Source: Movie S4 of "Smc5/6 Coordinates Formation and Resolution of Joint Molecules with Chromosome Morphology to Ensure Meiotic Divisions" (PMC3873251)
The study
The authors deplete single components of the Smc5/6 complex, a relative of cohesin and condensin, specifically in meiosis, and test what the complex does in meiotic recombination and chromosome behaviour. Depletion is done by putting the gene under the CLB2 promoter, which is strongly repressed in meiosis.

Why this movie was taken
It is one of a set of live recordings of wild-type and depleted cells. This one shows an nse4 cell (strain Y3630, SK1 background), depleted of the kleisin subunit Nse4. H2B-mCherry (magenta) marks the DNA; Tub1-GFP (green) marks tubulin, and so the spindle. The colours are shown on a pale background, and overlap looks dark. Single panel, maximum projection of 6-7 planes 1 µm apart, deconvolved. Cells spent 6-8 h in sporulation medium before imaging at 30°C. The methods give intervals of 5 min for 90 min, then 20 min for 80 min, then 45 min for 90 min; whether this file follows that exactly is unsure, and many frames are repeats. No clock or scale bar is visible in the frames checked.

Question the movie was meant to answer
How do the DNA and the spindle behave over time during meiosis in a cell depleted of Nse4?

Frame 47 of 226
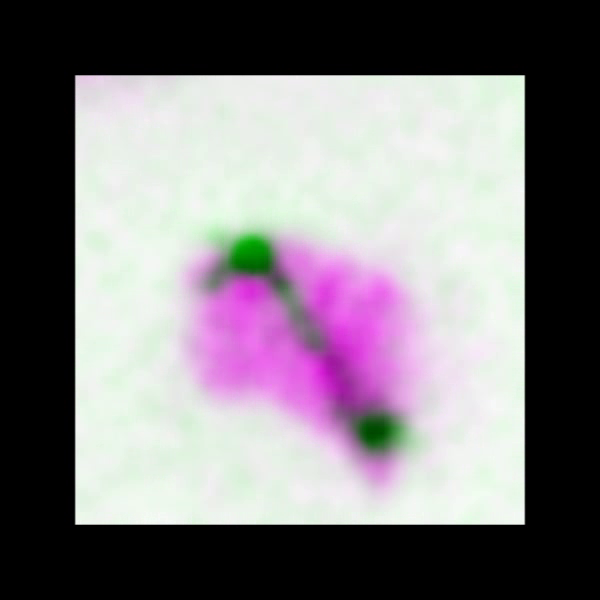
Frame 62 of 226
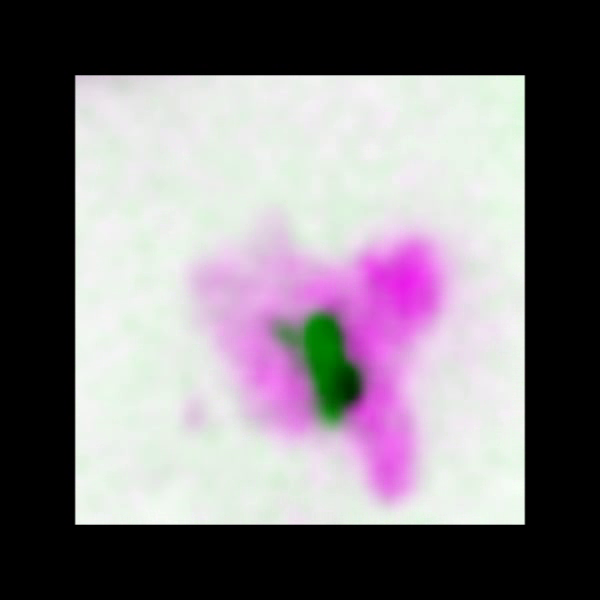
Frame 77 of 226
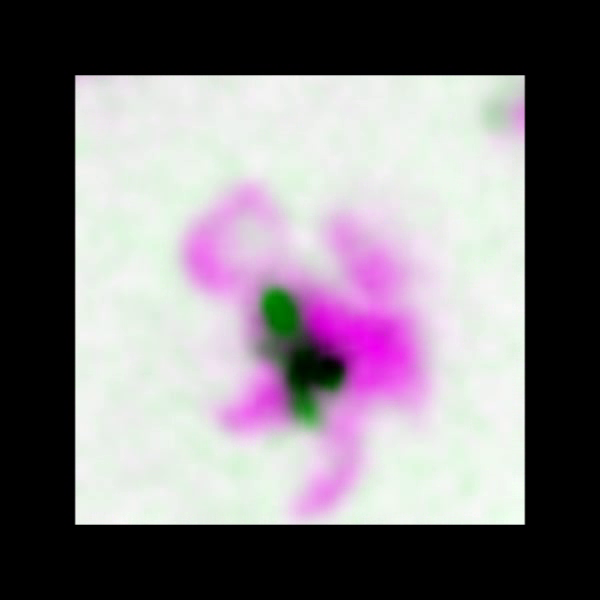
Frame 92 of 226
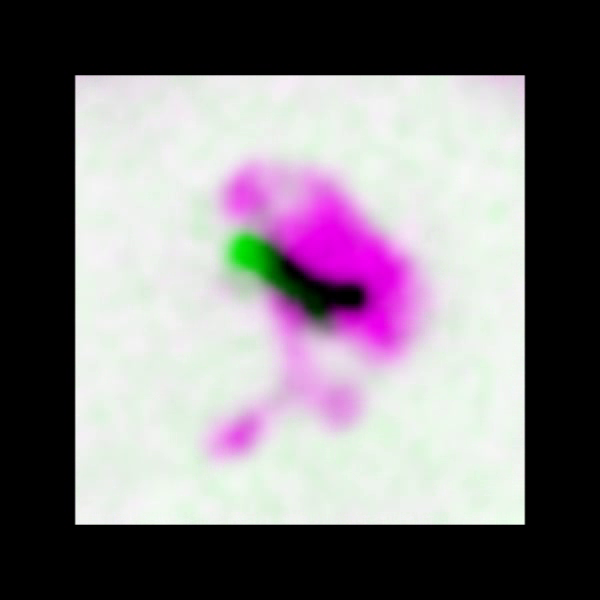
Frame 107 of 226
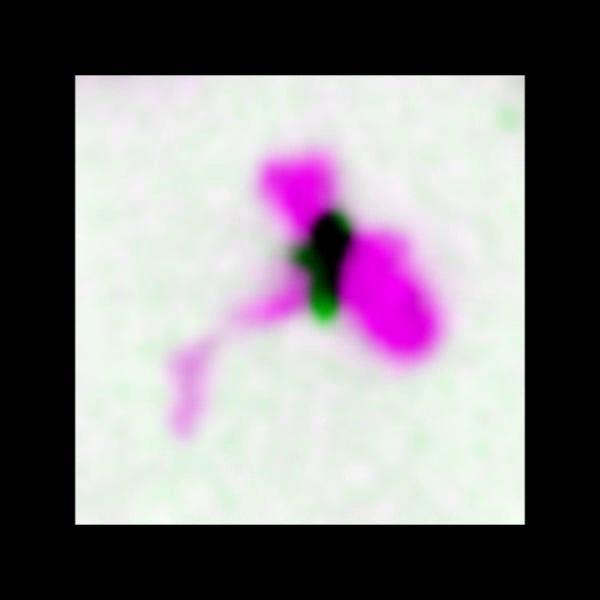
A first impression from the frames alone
One end of the spindle array repeatedly carries little DNA while the other stays buried in it. Seen: at 47 the pole with the side bundle is tubulin-rich with little H2B on it, while the opposite pole sits in chromatin that tapers past it. At 62, 77, 92 and 107 one end again shows tubulin with less H2B overlap than the other, and by 137 about half the bar is bare. Individual notes treat the bare ends separately; together they suggest a lasting asymmetry. Known: a bipolar spindle with bi-oriented kinetochores should pull on both poles similarly. Inference: DNA that cannot part may end up held by one pole, or one pole may be weakly attached, perhaps linked to old versus new pole body identity. Pole identity cannot be followed between these widely spaced images, and projection could create the overlap differences.

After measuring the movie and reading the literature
Spindle ends poke out of DNA that cannot divide
In one yeast cell lacking Nse4, a spindle end stuck far out of the undivided DNA in two of seven images, and nothing in the movie shows that it was the same end each time.

The test the claim most needs, following marked poles with kinetochores, cannot be run: this strain has no pole marker and only one nse4 cell was filmed with DNA and tubulin.

Cells without Nse4 enter the meiotic divisions with chromosomes still joined by recombination intermediates. The spindle lengthens but the DNA cannot follow. The first reader saw one spindle end with little DNA in several images and suggested that one pole stays poorly loaded.

The claim rests on seven distinct images, 10 min apart. At 1:00 and 1:30 one end is far poorer in magenta than the other (0.04 against 1.00, 0.00 against 0.97). At 1:20 the difference is 0.54, barely above the largest control difference at matched scale, 0.51. At 0:30 and 1:10 small channel shifts abolish it, and at 0:40 and 0:50 the differences are small and unstable. So 2 of 7 images stand clearly beyond the controls, and the 1:30 bar is faint enough to be a spindle remnant. At 0:30 the nuclear signal divides 0.51 to 0.49 about the spindle midpoint: neither pole holds the DNA.

What speaks for something unusual is that 4 of 10 nse4 images exceed 0.42, against 1 of 39 or 3 of 40 control measurements, depending on threshold. But these are successive images of one cell, saturated and projected, and magenta may include the securin-tdTomato that the strain also carries.

Continuity of one pole is not seen. The long spindle gives way to a short structure, probably becoming two meiosis II spindles in one nucleus. In the nse4 pole-body movie two foci become four, and an smc5 cell shows paired, bent and forked arrays in one DNA mass. This remains an inference: here the spindles are not resolved, only 0:50 and 1:10 keep three ends at every threshold, and a faint third end also appears at 0:20. With four poles, the bare end at 1:00 need not be the one at 1:30; its image side changes, though rotation could do that.

The paper prints this cell with its bare ends (Fig 2E) and counts spindles extending beyond undivided DNA (Figs 3A, 10F). The nearest other study reports collapsed, aberrant spindles from meiosis II on in smc6 cells; srs2 cells and fission yeast skp1 cells behave similarly. Passages read do not measure DNA per pole.

Seen: in one cell, a spindle end emerges far from the undivided mass in two images, a form of the known phenotype. Untested: lasting asymmetry, pole age and attachment.

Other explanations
1. One pole lastingly poor in DNA or weakly attached, perhaps by pole age: about 4%. For: strong differences at 1:00 and 1:30, more large differences than controls. Against: equal nuclear halves at 0:30, small unstable differences at 0:40 and 0:50, side in the image not constant. Pole age and kinetochores untested.

2. Projection, saturation or registration alone for the whole set: about 15%. For: the 0:30 and 1:10 differences lose their sign on small shifts. Against: 1:00, 1:20 and 1:30 keep theirs; projection can hide a bare pole but not make one.

3. A real but transient unequal capture of chromatin at meiosis II: about 12%. For: the late differences exceed controls; Fig 9E shows abnormal sister CEN5 behaviour in nse4 at anaphase I. Against: one cell, one CEN marker, no per-pole DNA in the paper.

4. The bare bar at 1:30 is a spindle remnant or cytoplasmic microtubules, not a pole: about 4% as the main account, but plausible for that image (faint, no pixels above threshold 150, gone by 1:40). If so, only 1 of 7 images remains clearly beyond controls.

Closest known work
Nearest: PMC3873250 (opened by passages): smc6-56 cells fail to segregate chromatin; anaphase I and II spindles collapse, with aberrant shapes from meiosis II on. Same process; fixed cells, other subunit, no per-pole DNA. Left as new: only that one end was far poorer in 2 of 7 images of one nse4 cell.

PMC3820751 (opened by passages): smc5/6 mutants including nse4-mn fail to segregate DNA, Spo11-dependent; abnormal elongated spindles shown in smc6-56. No pole asymmetry in the passages read.

PMC6823294 (opened by passages): srs2 cells divide pole bodies but keep one nucleus. Different gene.

PMC3264600 (opened by passages): fission yeast skp1; recombination entanglement bends and collapses the meiosis I spindle, most chromatin gathers to one side, crossing meiosis II spindles share one nucleus. Different species and gene.

PMC7669271 (abstract only): pole-age asymmetry through Cdc5; no DNA load.

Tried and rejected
My first control comparison used mixed thresholds and unmatched magnification; redone in a check. The correction raised the control maximum from 0.42 to 0.51, so 1:20 became marginal. At a deliberately smaller scale (0.63) controls reach 0.58. Following one poor end: rejected (seven images, 10 min apart, no marker). One pole holding the DNA at 0:30: rejected, halves 0.51 / 0.49. Asymmetry at 0:40 and 0:50: rejected, signs unstable. Skeleton end counts depend on threshold. Cnm67 peaks in prophase discarded (nuclear Pds1 signal); a fifth focus in S7 at frame 205 not interpreted. Pole-age searches found no match.

